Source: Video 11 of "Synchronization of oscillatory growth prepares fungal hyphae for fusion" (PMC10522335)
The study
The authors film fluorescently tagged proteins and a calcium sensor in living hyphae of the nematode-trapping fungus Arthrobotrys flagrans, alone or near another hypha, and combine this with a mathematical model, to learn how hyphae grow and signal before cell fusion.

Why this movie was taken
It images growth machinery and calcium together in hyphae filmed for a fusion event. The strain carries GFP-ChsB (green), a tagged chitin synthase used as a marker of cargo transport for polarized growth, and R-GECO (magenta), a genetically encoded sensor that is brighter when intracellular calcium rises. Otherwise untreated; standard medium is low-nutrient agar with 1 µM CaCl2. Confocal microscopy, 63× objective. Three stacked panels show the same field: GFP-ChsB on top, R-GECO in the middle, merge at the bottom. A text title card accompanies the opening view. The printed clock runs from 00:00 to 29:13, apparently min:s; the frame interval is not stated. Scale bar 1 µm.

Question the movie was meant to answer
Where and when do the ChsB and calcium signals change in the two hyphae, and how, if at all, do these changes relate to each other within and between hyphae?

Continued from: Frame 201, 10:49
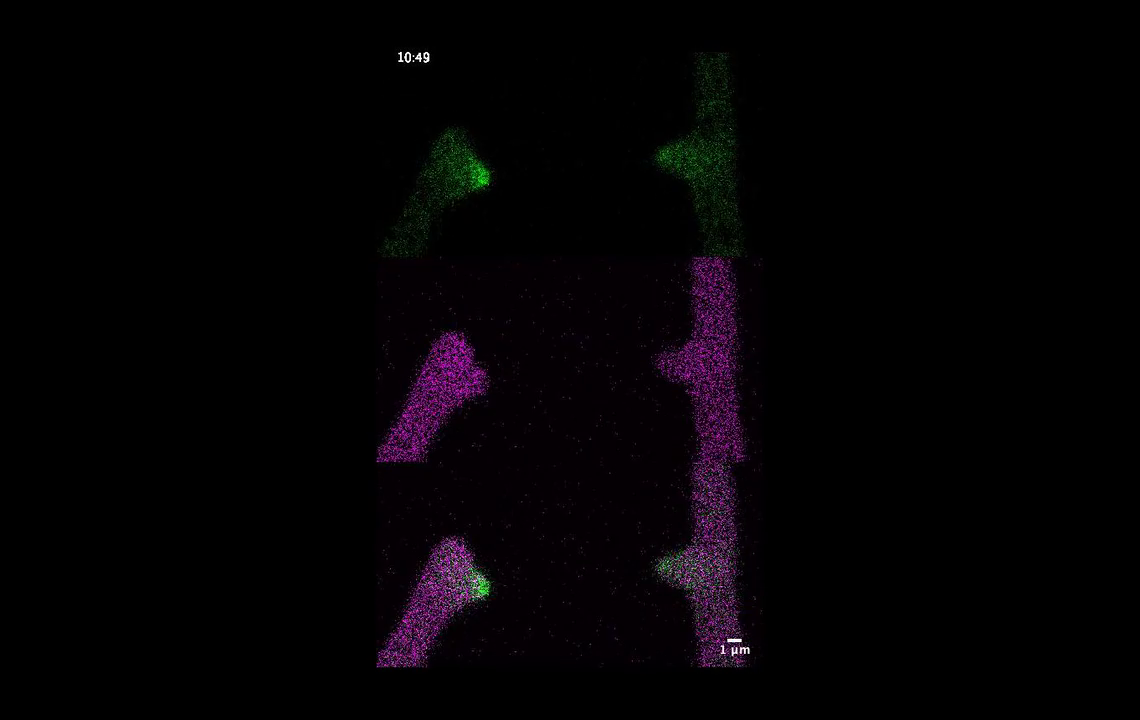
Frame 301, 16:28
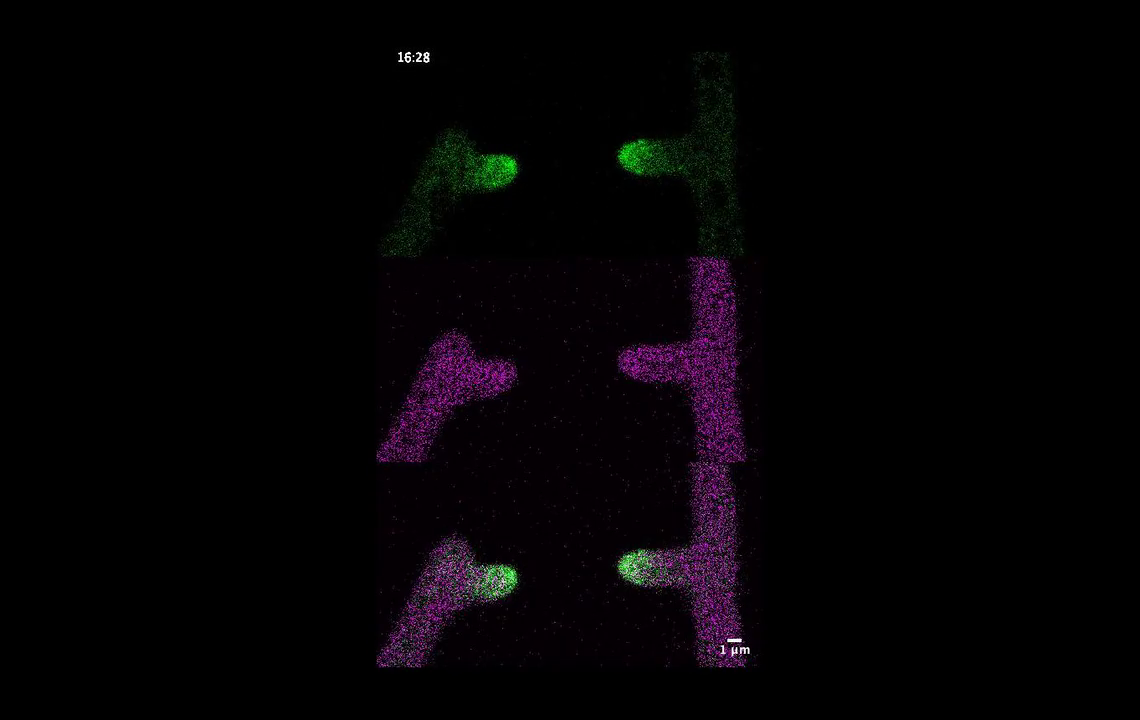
Both hyphae have now established growing tips on the new axis and are homing toward each other. Since 10:49 the crossing hypha's branch has advanced nearly 3 µm to about 5 µm long, and the free hypha's outgrowth has advanced about 2 µm, so the gap has narrowed from 12 to about 7 µm. The pointed outgrowths have become blunt domes about 2.5 µm wide.

ChsB is now concentrated at both tips and sparse in the parent hyphae, including the abandoned apex. Transport or local retention has probably built a standing pool, so a pulse now tightens or loosens this pool rather than creating and emptying a patch.

Alternation persists: the branch's ChsB is tightest around 15:07–15:20, the free tip's around 15:54–16:08. R-GECO rises throughout each cell in turn, peaking near 15:07 and 15:54. The free tip focuses ChsB by 15:34 while its R-GECO is still low, again putting cargo gathering first. By 16:28 both cells' R-GECO is low and the free tip's cargo has loosened.

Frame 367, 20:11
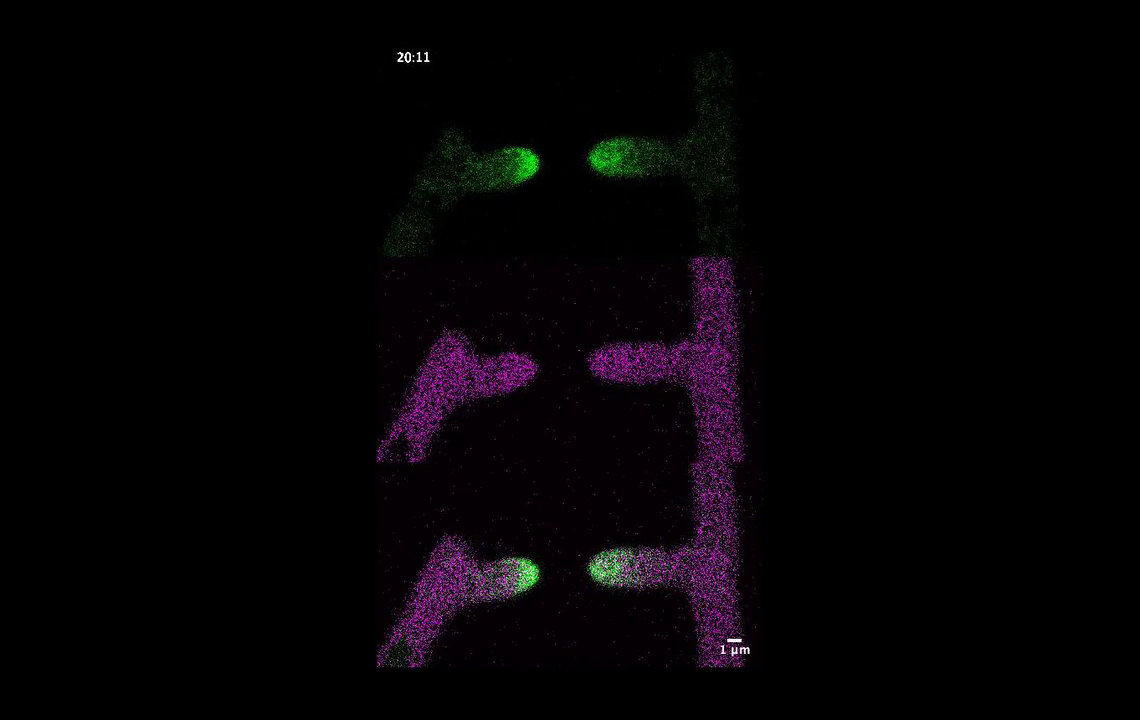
Both hyphae keep homing along a shared axis, and the alternating rhythm continues at close range. The crossing hypha's branch has grown about 2 µm, to roughly 7 µm long, and the free hypha's outgrowth about 1.5 µm, so the gap has closed from 7 to just over 3 µm. Their rates, near 0.5 and 0.4 µm/min, are close to those of the previous interval, so proximity has not visibly slowed growth.

Each tip keeps its ChsB pool, but the cap tightens in turn. The free tip is tight at 19:04 while the branch loosens, the branch sharpens from 19:24 to 19:51 as the free tip loosens, and by 20:11 the roles have swapped again. Branch peaks near 16:55, 18:30 and 19:51 and free-tip peaks near 17:35 and 19:10 lie about 80–95 s apart, so the cycle is only slightly faster than before, still roughly in antiphase.

Calcium pulses are becoming weaker and less regular. R-GECO rises modestly throughout the crossing hypha near 18:23 and 19:51, together with ChsB, and in the free one near 19:00. The crossing hypha also brightens sharply for a single frame at 18:50, while its ChsB is loose, so a brief calcium spike can occur without cargo gathering.

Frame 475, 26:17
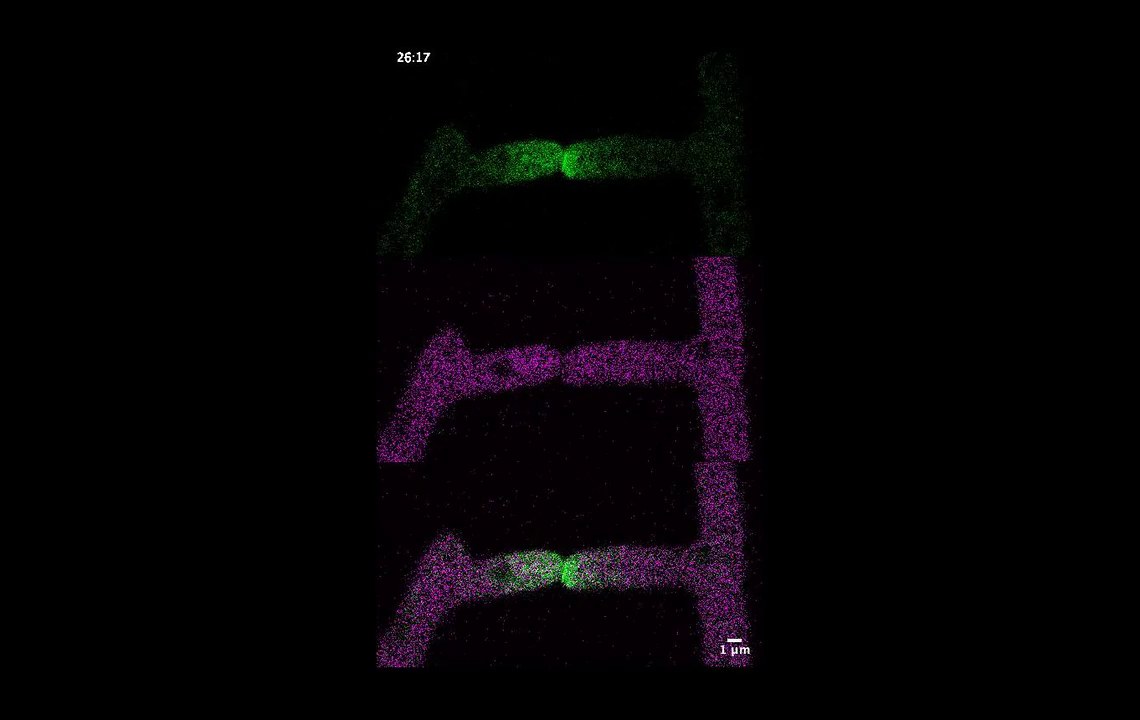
The two tips have met head-on, yet they still take turns gathering cargo and keep extending. They close the last 3 µm or so without visibly slowing, each contributing about 1.5 µm, and touch at about 23:35–24:00. The junction then stays put, but from about 24:00 to 26:17 the two parent hyphae are displaced in opposite directions, each by 0.3–0.4 µm. Opposite shifts exclude stage drift, so the bridge is probably still lengthening against the contact, pressing the tips together. A narrow waist, widening from about 1.6 to 2.3 µm, and a thin gap in R-GECO separate the cells, so the walls have probably adhered without an open pore; flattening of the tips would widen the waist this way.

ChsB is now tightest at the contact face. It favours the free hypha near 24:28, the branch around 25:09, the free hypha near 25:43 and the branch again at 26:17. That spacing, near 70 s, is faster than the 80–95 s before contact. Signalling therefore outlasts contact, perhaps directing secretion for adhesion and wall remodelling.

Calcium pulses fade. R-GECO jumps throughout the free hypha at 24:21, for about one frame, stopping sharply at the contact face, which supports a closed junction. It is slightly high in the branch at 24:49, and no clear pulse follows in either cell. A rounded compartment excluding R-GECO, probably a vacuole or nucleus, now sits behind the free hypha's tip.

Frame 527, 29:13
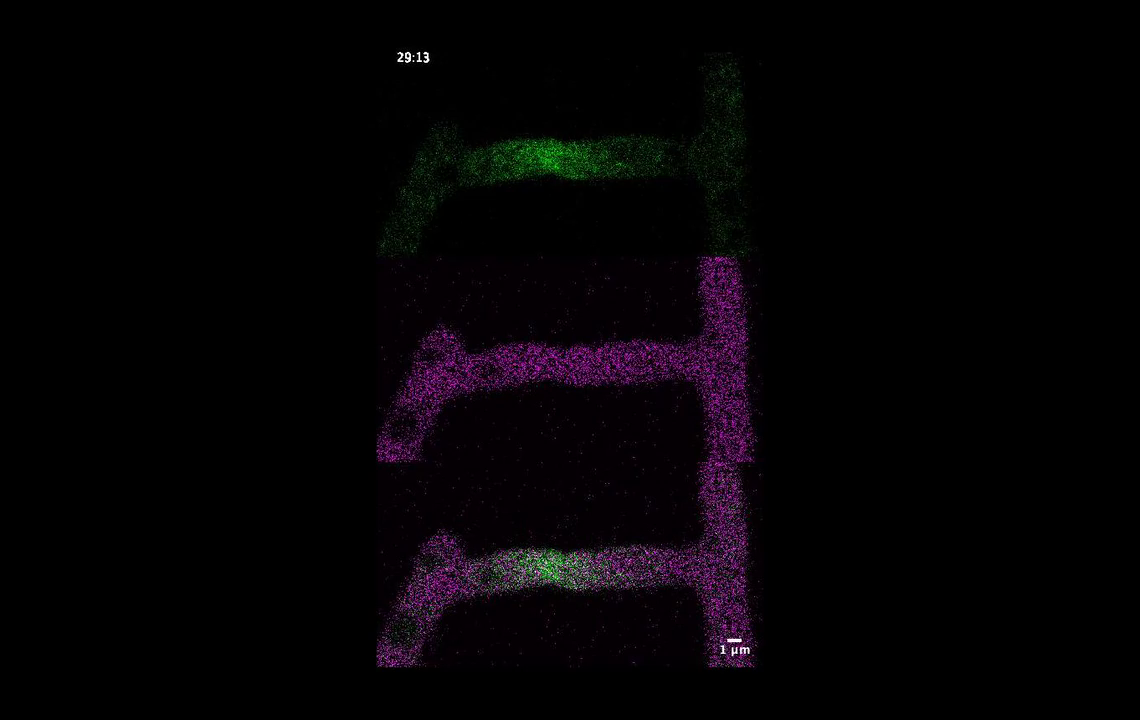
The two hyphae are consolidating their contact into a bridge, but an open pore is not established. The waist fills out gradually, from about 2.3 µm at 26:17 to about 2.7 µm by 28:05–29:13, close to the bridge's width, and the R-GECO dip at the seam shallows without clearly vanishing. Tips pressed flat against each other would give this shape as readily as wall thinning. The parent hyphae are pushed apart by roughly another 0.2–0.3 µm each until about 28:00, then hardly move, so the push is ending.

ChsB still takes turns, though the pools now merge into one focus at the junction. It leans toward the free hypha's side near 26:50, the branch near 27:20, the free side near 27:55, the branch near 28:25 and the free side again from about 29:00, keeping the roughly 67 s cycle. From about 28:50 the focus weakens and spreads, which may mean delivery is winding down, although this is also when earlier cycles release cargo.

R-GECO shows no calcium surge that would suggest membrane damage. The free hypha stays about 10% brighter than the crossing one until about 28:40; the difference then shrinks to a few per cent as one dims and the other brightens slightly. In the study's companion R-GECO movie, a larger difference disappears within about a minute, some 6 min after contact, probably on cytoplasmic mixing. The change here could be its start, but it is small and the movie ends too soon to tell.

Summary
Two *A. flagrans* hyphae find each other by delivering growth cargo in pulses, by turns. ChsB probably rides on vesicles captured at the facing cortex and then released or secreted. It gathered on the crossing hypha's side wall at 00:20, 01:55 and 03:36, and on the free hypha's flank at 01:07, 02:42 and 04:23, giving a cycle near 100 s with the partners half a cycle apart. By 06:39 both sites had swollen. The swellings became directed outgrowths by 10:49 and blunt growing tips by 16:28, each with a standing ChsB cap, while the free hypha's original apex was abandoned. The tips sped up to about 0.4–0.5 µm/min and touched at about 23:35–24:00, when ChsB concentrated at the contact face and kept alternating from side to side. R-GECO rose throughout each cell in its own turn until the pulses faded around contact. By 29:13 the junction resembled a bridge with a slight waist; an open pore is unproven, though the two cells' R-GECO levels drew closer in the last half minute.

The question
The movie answers both parts, more firmly before contact than after. ChsB focuses at facing sites and alternates between cells from the first minute to the end. Calcium rises cell-wide by about 20–35%, without a visible local focus, once per ChsB pulse in the same cell and in antiphase with the partner, for about the first 17 min. It weakens after about 18 min; the last clear pulse is the free hypha's at 24:21. ChsB still alternates after that, so its late rhythm does not need calcium pulses that R-GECO can detect. Within a cell the two signals start together within one 7 s frame in the first 10 min. Later the free hypha's ChsB often focuses about 8 s ahead, but the crossing hypha's does not. In both, R-GECO falls about 5–10 s before ChsB disperses. Sensor response and 7 s sampling limit the order, and nothing here tests causation or identifies the signal between cells.

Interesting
1. The bridge may push its parents apart. They hold still until contact, then between about 24:00 and 28:30 shift in opposite directions, each by 0.6–0.7 µm, which stage drift cannot explain. Continued extension against the contact could press the tips together for adhesion. I am fairly confident of the movement, less so of its cause. Tracking fiducial beads and both hyphae around contact would time the push; changing turgor would test its source.

2. The cycle stays near 95–100 s over most of the approach, even as the gap halves, shortens to about 80–90 s in the last few minutes, and is about 67 s after contact. Distance alone is therefore a poor explanation; in the companion R-GECO movie the crossing hypha keeps about 106 s until contact. Contact, tip size or cell age could set the faster pace. In *Neurospora*, single germlings already oscillate and a pair adjusts its timing when close (PMC13075794), so coupled pacemakers are plausible. Confidence is moderate. Measure period against distance and contact in many pairs, with solitary tips as controls.

3. The free hypha abandons its apex and starts a new one on its flank. The partner's signal may outcompete the existing polarity site. The switch is clear, its cause is not. Image polarity markers with and without a partner, or in signalling mutants.

